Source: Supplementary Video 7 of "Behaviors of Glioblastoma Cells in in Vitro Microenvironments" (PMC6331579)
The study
The authors culture four human glioblastoma cell lines (LN229, SNB19, U87, U251) in hollow micro-chambers (200 × 200 µm) moulded in collagen gel, and compare their shape, proliferation, migration and invasion. They also film the same lines on ordinary petri dishes.

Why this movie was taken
It is the flat, two-dimensional comparison for one line, LN229, on a petri dish on Day 1, with no collagen chamber. The cells carry green fluorescent protein introduced by lentivirus, so green marks the cells themselves; it is not described as a reporter of any activity. Single panel, one field, with no clock or scale bar visible in the first and last frames. For the migration experiments the paper describes an inverted fluorescence microscope with an on-stage incubator (37 °C, 5% CO2), and one image every 15 min for 12.25 h; whether this 47-frame file follows exactly that schedule is not stated. Pixel size is not given.

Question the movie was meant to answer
What shapes do LN229 cells take on a flat dish, and how, if at all, do they move over time?

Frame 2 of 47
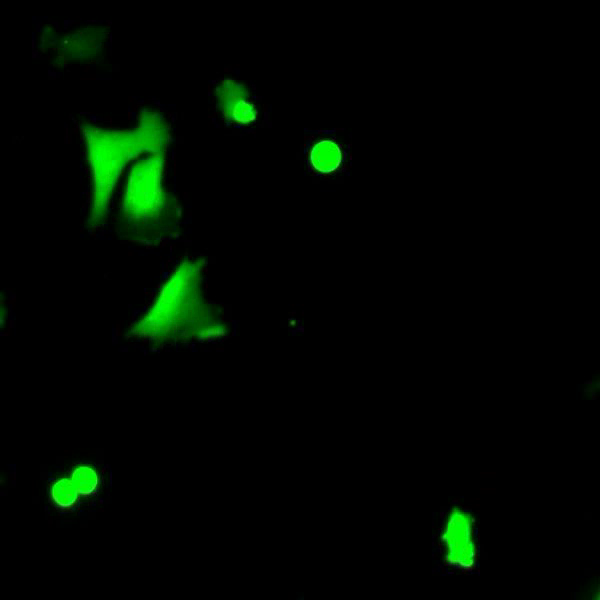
LN229 glioblastoma cells crawl on a dish by a cycle of adhesion and force. Actin polymerisation pushes out a thin lamella, integrin adhesions grip proteins on the plastic, and myosin II contraction pulls up the rear. A flat, rigid surface generally favours broad, spread shapes, and the movie tests which shapes these cells take here and whether they travel, without collagen walls to guide them. GFP fills the cells, so its brightness reflects both cell thickness and expression level, not activity.

At the start the sparse population is in mixed states. One cell has just divided: it was a single smooth sphere in frame 1 and is now a touching pair of similar-sized spheres, as when a contractile ring cleaves a rounded mitotic cell. The other, lone sphere has kept its shape and could be in mitosis, poorly attached or dying. The spread cells are well anchored: the triangular cell and its branched neighbour have concave edges drawn between pointed corners, as expected when contractile tension pulls between adhesion sites. The cell tucked against the branched one is polarised, with a thick, bright body and a thin, faint, ruffled-edged fan that is probably its lamella and predicts the direction of travel. The small, knobbly cell far from the group has shortened from a longer bar and may be blebbing or only partly spread. Later shape changes should separate these possibilities.

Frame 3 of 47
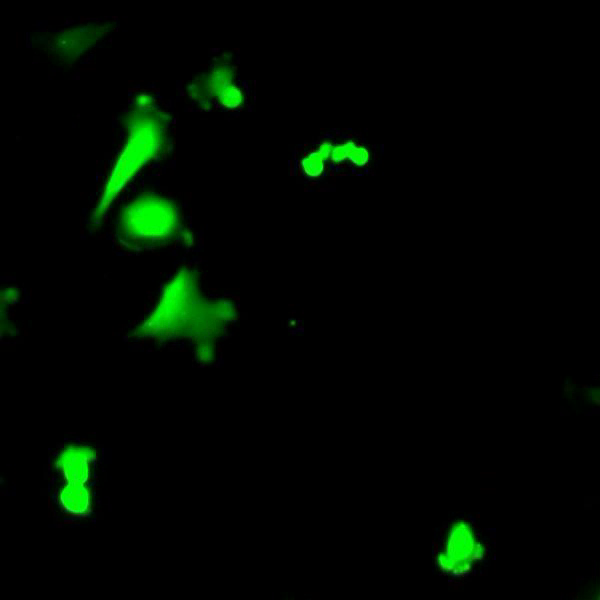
The lone sphere was most likely a mitotic cell that has now divided: two similar-sized lobed masses lie side by side where it sat. At mitotic exit, the contractile ring cleaves the cell and the cortex often blebs before the daughters re-adhere. Apoptotic fragmentation is still possible, but the near-equal split argues against it. It is the second division within two frame steps. In the earlier-divided touching pair, one daughter has pushed out a broad, ragged cap, probably the start of spreading, while the other is still round.

Among the anchored cells, the branched one has given up its side corner and become a spindle. Its tail tip stays in place while a ruffled front forms at the opposite end, so it has probably released one adhesion and polarised. Its neighbour has detached from it, drawn up its rear and moved its body into the fan, which supports the predicted direction. That cell is now rounder, and whether it is preparing to divide is unclear. The triangular cell holds two old corners and extends two blunt lobes on its free side.

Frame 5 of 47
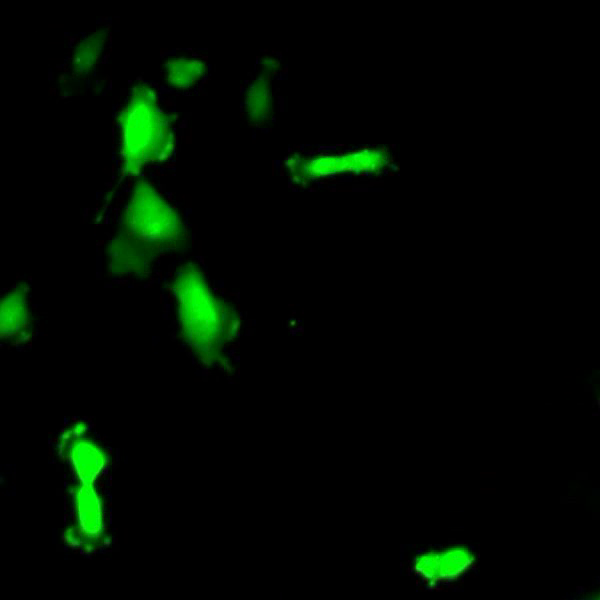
The newly divided cells are re-adhering and spreading apart, which settles the earlier question: the lone sphere divided rather than fragmented. Its daughters first rounded up side by side, then stretched into a bar with ragged protrusions at both outer ends. The touching pair is doing the same, each cell extending a ruffled edge away from its partner while a narrow waist joins them, possibly an uncut intercellular bridge. This opposed traction may help sisters separate. Near the spindle cell, a crowded cluster has resolved into two dim cells moving apart; whether they are sisters is unclear.

The spindle cell has drawn its cytoplasm forward, leaving a thin, beaded tail still stuck at its tip, so its rear adhesion has outlasted contraction. The rounder neighbour did not enter visible division; it became angular and cast out a new thin lamella. The triangular cell quickly lost its sharp side corner, and its two lobes gave way to a ruffled margin, probably shifting its polarity. The knobbly cell now shows a cleft, but division there remains unproven.

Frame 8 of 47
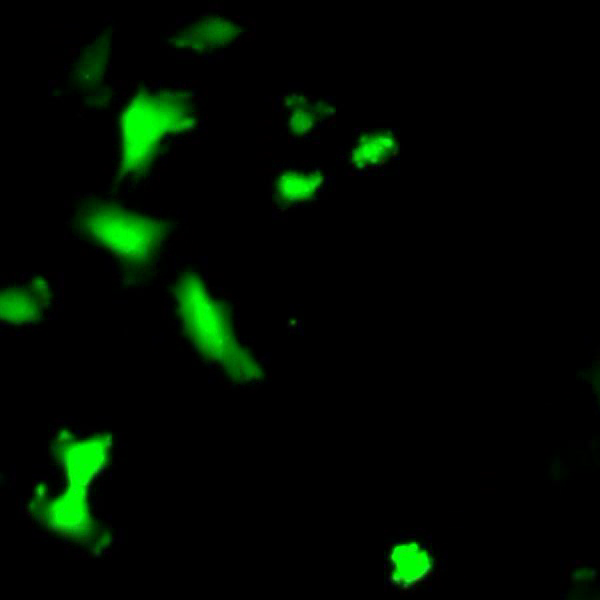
The daughters of the sphere that divided have now parted. They pulled in opposite directions into a longer, dimmer and therefore probably thinner dumbbell, and the connection then gave way quickly. Each cell recoiled into a compact, lumpy body, as expected when stored tension is released. Traction probably helped to break the bridge, though abscission machinery cannot be seen. The other pair stays joined and its waist has thickened, so it is not steadily narrowing towards separation.

A dim cell crawled up to the stretched daughters, then rounded and put out two ruffled arms away from the nearer one. That could be contact inhibition of locomotion, or chance. Its former neighbour moved off and spread into a spindle.

The older spindle cell largely withdrew its tail while a small side protrusion grew into a broad fan, turning its front sideways. The cell below it withdrew its lamella and spread crosswise, while the formerly triangular cell committed to one elongating end. The distant knobbly cell's cleft closed into a single mass, which weakens the case for division. Despite its compact shape it is crawling: it is now about one cell length from where it was in frame 2.

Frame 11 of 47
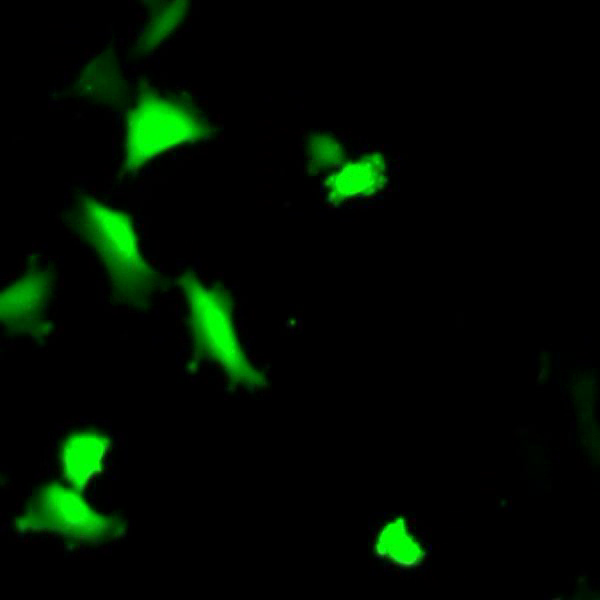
The two daughters that had parted are back together, so their recoil was not a lasting separation. Each began to re-spread, one showing a bright rounded body behind a thin lamella, and they met beside the dim cell. They now form one bright, blebbing mass, probably two overlapping bodies. An unseen bridge may have pulled them back, or they may have collided by chance; fusion cannot be judged. The dim cell's renewed contact weakens the case for contact inhibition.

The other pair's thick waist gave way abruptly, and the upper cell drew in a lumpy stalk. Its sister flattened into a broad crescent while it stayed compact and touching, so daughters need not re-adhere in step.

The older spindle cell consolidated its fan into a pointed corner, becoming a tense triangle. The cell below swung its lamella toward the elongated neighbour, almost reaching it. A dim cell rounded briefly, then re-extended in a new direction and crawled away, so rounding here can accompany repolarisation without division. The distant knobbly cell remains a single compact body.

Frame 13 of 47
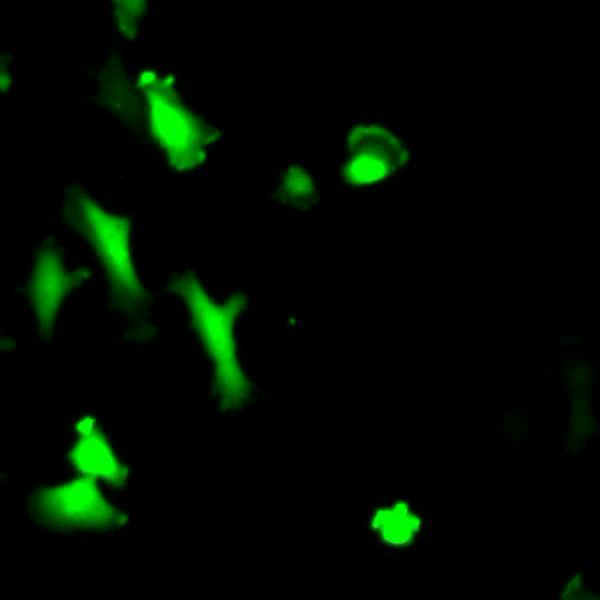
The bright mass has switched from blebbing to lamellipodial spreading. Its knobs gave way to ruffles on one side, then to a single broad fan with a thick, bright rim, probably an actin-rich ruffle, in front of a smooth body. It now behaves as one polarised cell, yet it holds nearly as much GFP as both daughters did together before they met, about twice one daughter, and no second daughter has left. The two have probably merged into one cell, most simply by an uncut bridge reopening, although one lying on top of the other is not excluded. The dim cell broke contact and fanned out the opposite way, which revives contact inhibition of locomotion as an explanation.

The tense triangular cell first pushed a lobe from its concave edge, then quickly lost its lower corner and lengthened behind that new front. Bright knobs at its opposite end suggest membrane gathering as that end retracts. Below it, a fine thread briefly linked two neighbours; the contact has since gone, and the elongated one has grown a side branch facing away.

The lower pair still touches, its upper cell extending a knob away from its sister. The distant knobbly cell reshapes its lobes without spreading, consistent with persistent blebbing and weak adhesion.

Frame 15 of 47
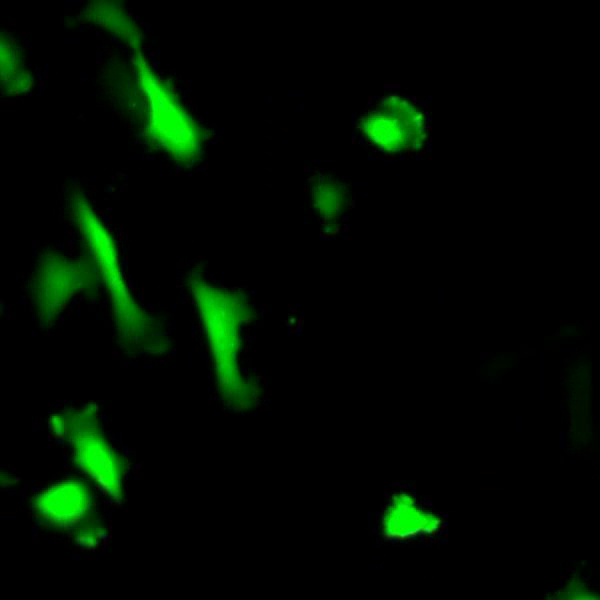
The fan-fronted cell is now truly crawling: its bright body has moved into the space its fan held, while the ruffled rim stays ahead and swings sideways. Body and front advancing together fit a single polarised cell, with myosin probably drawing the rear up behind actin-driven protrusion. The dim cell is also displaced, but its thin front briefly turned back toward this neighbour before moving elsewhere, so contact inhibition alone does not explain its path.

The lower sisters have parted. The crescent-shaped one quickly rounded, then sent out a knob-tipped arm, while its formerly compact sister elongated and spread a lobed front, so spreading is reversible.

The knobbed end I read as retracting has instead drawn out to a point, meeting a cell entering the field. Below, another cell narrowed into a spindle and broadened its lower foot as its neighbour's side branch reached it. The elongated cell's branch first became a taut corner, then a ragged lamella. The distant knobbly cell only rearranges its lobes.

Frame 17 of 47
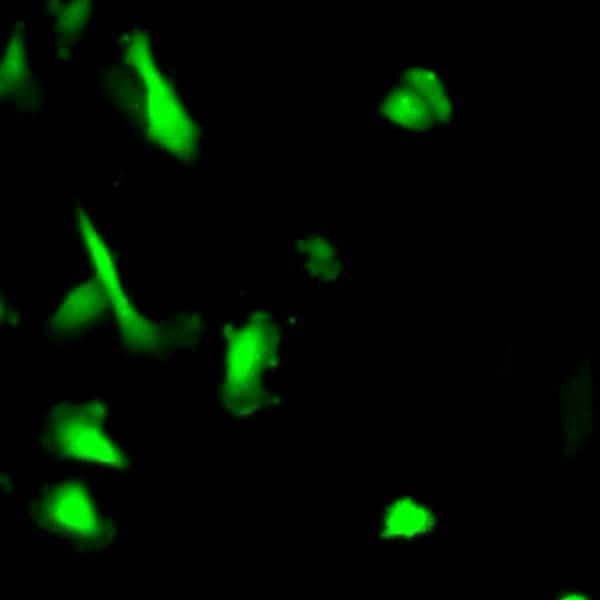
Contact between cells keeps breaking and re-forming, while each cell keeps replacing one front with another. The tense upper cell lost contact with the entering cell: its touching tip first rounded into a bright knob, as on release of tension, then broadened into a small ruffled end. The entering cell drew back, which fits contact-induced retraction, though simple loss of grip would look similar.

The elongated cell first spread a broad side lobe, then abruptly pulled in its pointed upper end. Its body became compact and bright with a knobbed margin, probably because myosin contraction overcame the old adhesion. The spindle cell extended a faint, thin lamella toward it.

The fan-fronted cell kept advancing, but its rim thickened into a crescent separated from the body by a dark cleft. The crescent is probably a large folded ruffle rather than one of the two daughters: it and the cleft hold less than half of the signal, while the body alone holds more than one daughter did. The dim cell crawled steadily away.

The lower sisters widened their gap, and the lower one briefly pushed a lobe toward its sister before replacing it with a side fan. The knobbly cell smoothed slightly without travelling.

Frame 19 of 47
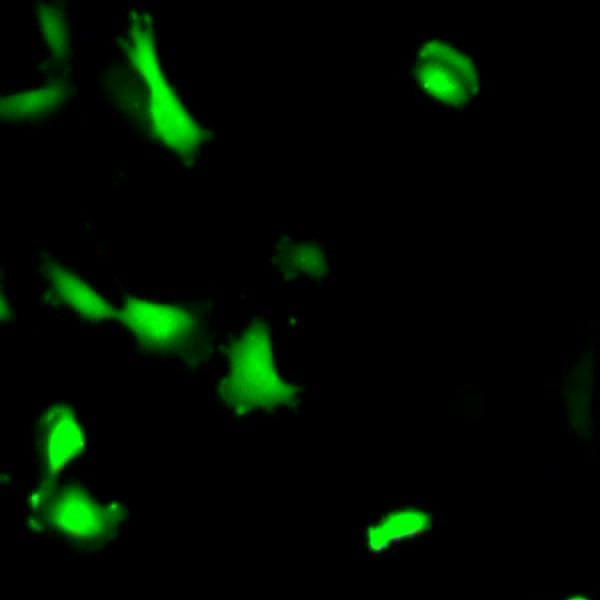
The spindle cell has completed a crawling step by moving its cytoplasm into its lamella. The lamella widened while the tail thinned; then the tail quickly withdrew, leaving a compact wedge with a new thin front. Its rear adhesion probably yielded to myosin tension. The cell it had overlapped narrowed and pulled the opposite way, so a thin neck joins them, probably a lingering adhesion. Beyond this pair, the contracted cell respread into a dimmer, probably thinner triangle with a ragged base.

The fan-fronted cell moved on with its crescent leading and the two staying parallel, which fits a folded ruffle at the front of the single cell that the daughters probably formed by merging. The lower sisters' gap closed as the upper one swung its body and extended a narrow process to the other.

The tense upper cell split its ruffled end into fingers that reach farther out, so they are more likely protrusions than retraction fibres. The distant knobbly cell elongated again into a bar with one knobbed end, suggesting polarisation, with little travel.

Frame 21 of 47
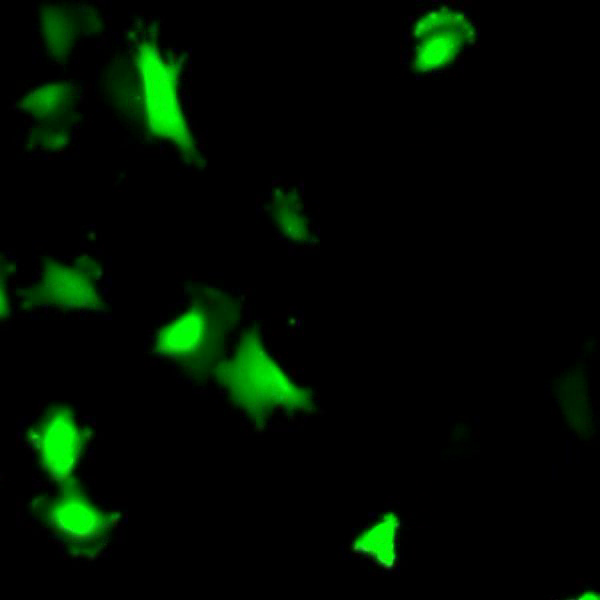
The spindle cell has broken its tether and moved on. The thin neck to its neighbour first stretched into a thread, then gave way, and each cell's near end drew back as stored tension was released. The spindle cell's body is now compact behind a wide, faint lamella that reaches the triangular cell's edge, while its former partner shortened into a broad triangle with a new ruffled lobe. This supports a lingering adhesion loaded by opposed traction.

The fan-fronted cell turned its crescent and its body followed, tapering at the rear, which again fits one crawling cell. The dim cell crawled the same general way behind ragged fingers.

The lower sisters probe more than they travel: the upper one cast out and withdrew a knob-tipped arm, and the lower one now extends the process joining them. The distant knobbly cell's bar forked at one end, then became a three-cornered wedge, so it probably now grips at several points and its polarisation was brief. It nevertheless advanced by about a third of its length.

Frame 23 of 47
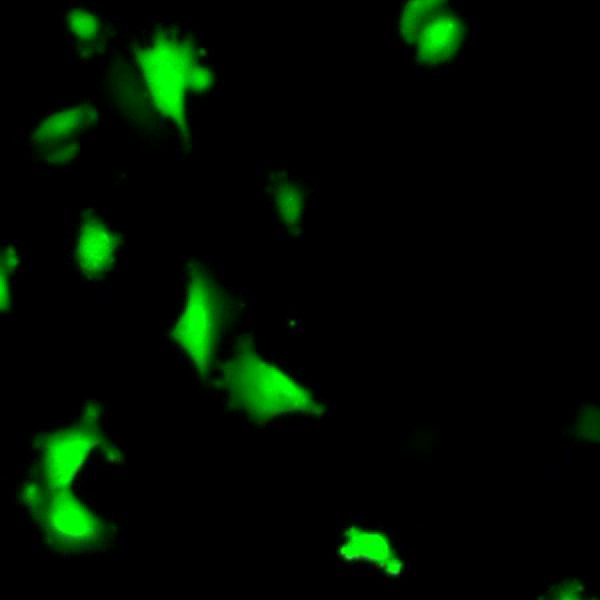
The spindle cell has stopped advancing on its neighbour and repolarised sideways. Its wide lamella first drew back from the triangular cell, opening a gap, while its body stretched along the lamella's base into a lozenge with points at both ends. Contact inhibition of locomotion would explain the switch, although its lamella could simply have lost grip. Its former partner completed a crawling step: it extended a lobe, then quickly released its rear corners and gathered into a brighter, probably thicker body where the lobe had been.

The fan-fronted cell's crescent briefly merged into a rounder body, then reappeared swung to one side, further favouring a folded ruffle over a second daughter.

The tense upper cell broadened behind its fingers as its tail thinned, and put out a smooth round bulge, probably a bleb. The lower sisters' join thickened, then narrowed, while the upper one cast two arms outward. The distant knobbly cell lost its three corners and re-formed knobs, so its multipoint grip was brief.

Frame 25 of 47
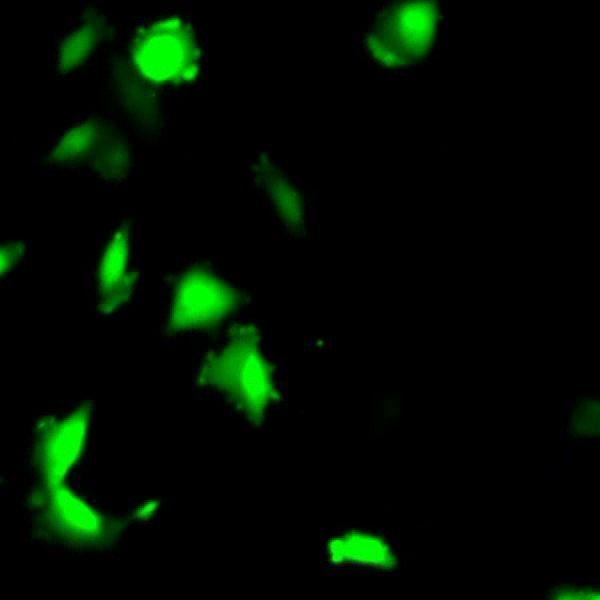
The tense upper cell has abruptly given up its anchored shape. Within one frame step it lost its tail, merged its fingers and became a bright ball, then showed a smooth core with a knobbed rim. Increased cortical contraction and adhesion release probably drove this, and the bulge seen earlier may have been an early sign. Mitotic rounding is plausible, but cells here also round without dividing, so only a later split would settle it.

The spindle cell touched its triangular neighbour, then quickly drew in its lower tip and shifted into the area its faint lamella held, becoming a compact triangle. The neighbour meanwhile released its far corner and pulled its thick body inward, yet kept a ragged front facing the contact, so contact inhibition is not consistent. The spindle cell's former partner re-elongated with a ruffled lamella at one end.

The lower sisters stay joined; the upper withdrew its arms while the lower cast out a thin, knob-tipped process. The knobbly cell became a bar again, without travelling.

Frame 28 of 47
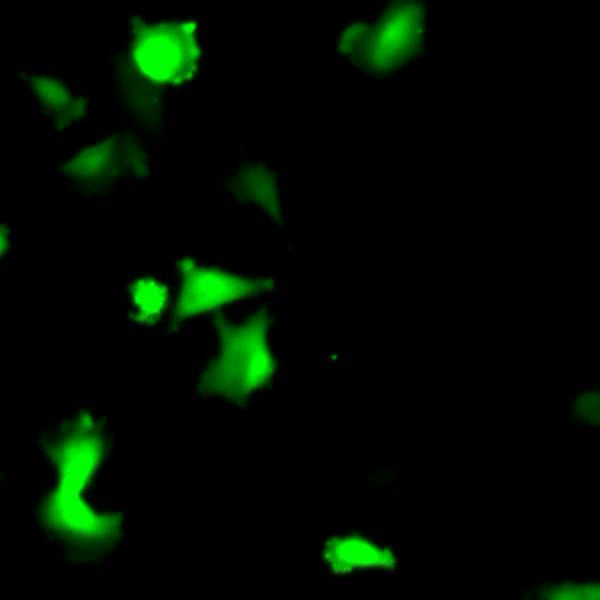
The spindle cell's former partner has swung from crawling to rounded blebbing without dividing. It first lost its elongated shape and lamella, then pushed a new lamella onto the compact triangular cell, and finally broke contact as a small, bright, knobbed ball. Contact-induced contraction fits, but its contraction began before the touch. The compact triangle briefly ruffled, then drew out a point on the side away from that cell. Its lower neighbour's ragged front became two taut horns, probably adhesions under myosin tension.

The upper rounded cell stays in place with an undivided core while its rim knobs keep rearranging. This outlasts the brief rounding seen earlier but still does not establish mitosis.

The lower sisters cast out and withdrew knob-tipped arms on opposite sides, then their join broadened as the upper one fanned outward at its far end. The dim cell changed its ragged bar into a broad front trailing a thin tail as it crawled on. The fan-fronted cell, partly out of view, crept back along its earlier course with its rim now on that side. The distant knobbly cell tapered at one end and hardly moved, perhaps because its grip is weak or uneven.

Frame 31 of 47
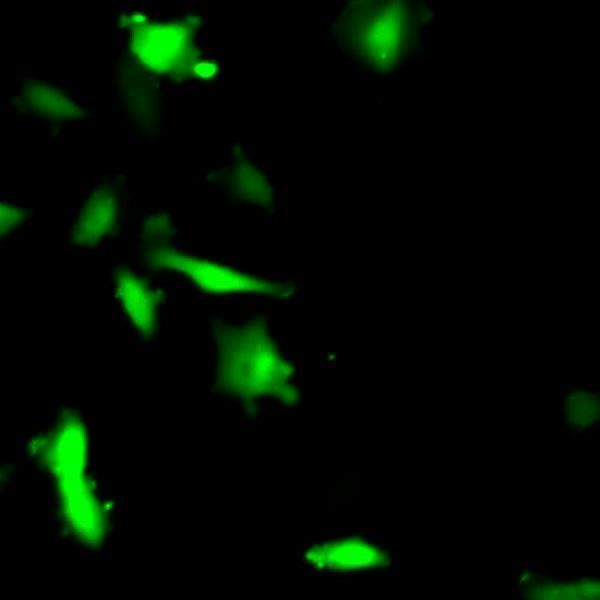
The spindle cell's former partner has re-adhered, so its blebbing was a reversible contracted state. The ball quickly stretched into a bar with ruffles at both ends, then smoothed into a spindle without dividing. Its compact triangular neighbour held its shape, then abruptly lost its lower corner and became a long, thin spindle. A dim, ragged foot at one end is probably a new lamella, with actomyosin tension narrowing the body once that adhesion yielded. The cell below lost its taut horns and pushed lobes out on the side away from this neighbour, so contact inhibition, which I had ruled inconsistent, is possible again.

The upper rounded cell's core has turned angular and one knob has swelled, still without a split; this weakens the mitotic reading.

The lower sisters drew in their fans and aligned end to end, with a faint seam that argues against fusion. The fan-fronted cell's crescent merged into a broad margin, again fitting a folded ruffle. The distant knobbly cell tapered at both ends but barely travelled.

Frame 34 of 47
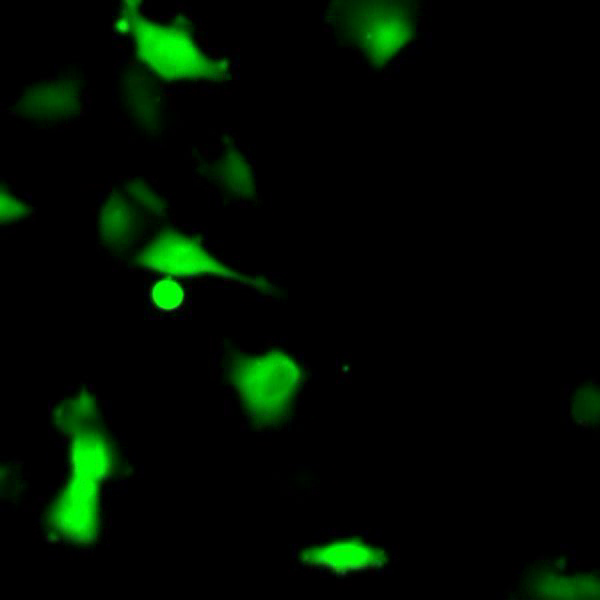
The spindle cell's former partner has probably entered mitosis. In one frame step it gave up its elongated shape and drew into a bright ball against the long spindle cell, then became a smooth sphere and held that shape. Entry into mitosis typically loosens focal adhesions while cortical tension and internal pressure round the cell. This smooth outline, unlike its earlier knobbed contraction, resembles the sphere that divided early on. Detachment or death remains possible until it splits.

The upper rounded cell did the opposite: its knobs gave way to drawn-out corners and it re-spread undivided, so its rounding was almost certainly not mitotic.

The long spindle cell moved its cytoplasm into its front, leaving a thin tail still attached. The cell below replaced its corners and lobes with a smoother margin; a bright ridge became a ring around a dim oval, perhaps a folded or circular ruffle. The joined lower sisters keep swapping protrusions, the upper one replacing a knob-tipped side lobe with a ragged end fan. The distant knobbly cell points at both ends, still without travelling.

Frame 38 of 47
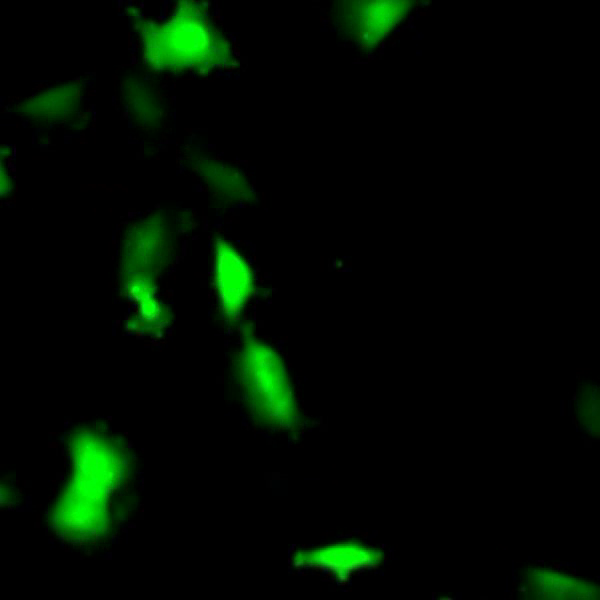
The spindle cell's former partner has divided, confirming that its smooth rounding was mitotic. It stayed a sphere at first, then within one frame step became two similar-sized cells, as expected when the actomyosin contractile ring cleaves the cortex. The daughters first looked angular, then rounded up again and turned as a pair. Now they are re-adhering: the lower one has a thin, ruffled fan facing away from its sister, while the upper touches the dim cell above. They remain joined by a narrow waist, so abscission is probably incomplete.

The long spindle cell did not keep moving away from its tail as I had implied. Its opposite end let go and its body moved toward the tail side, ending as a compact lozenge, so the tail adhesion probably held while polarity reversed. Below it, the ring quickly disappeared as that cell elongated, favouring a transient ruffle. The upper cell flattened around a thick core without dividing. The lower sisters cast out and withdrew side lobes; the distant knobbly cell barely travelled.

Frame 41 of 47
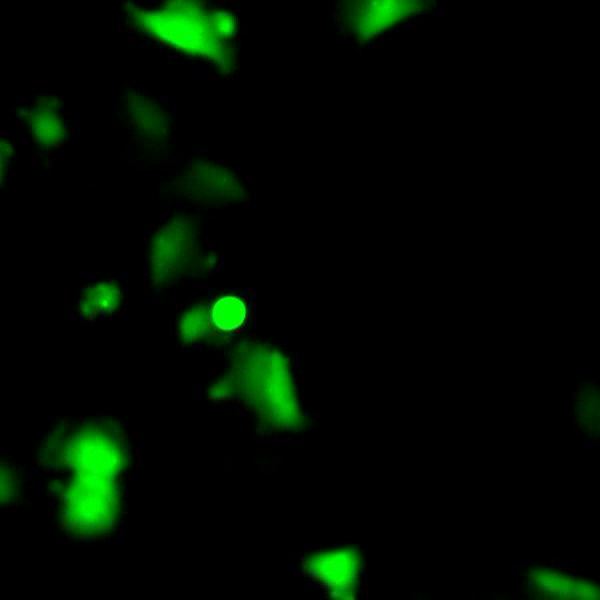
The newly divided sisters have separated the way the first parted pair did, by pulling against each other until the link gave way. Ragged protrusions formed at their outer ends, the pair stretched into a dimmer, smoother bar, and within one frame step they were two compact bodies well apart. This second case strengthens the idea that traction helps sisters part, although a lasting separation is unproven because that earlier pair re-met.

The former long spindle cell, the compact lozenge, has probably entered mitosis: in one frame step it drew into a bright, smooth sphere and has stayed one. Its lack of knobs resembles the three earlier spheres that divided. One daughter now touches it beside a faint lamella.

The cell below the sphere spread sideways, its ruffled margin narrowing to a blunt lobe. The upper cell pulled its many-pointed edge into a taut band between two corners, beside a round bulge that may be a bleb. The lower sisters stay joined across a broad contact marked by a faint seam, and the distant knobbly cell became a wedge that is moving out of view.

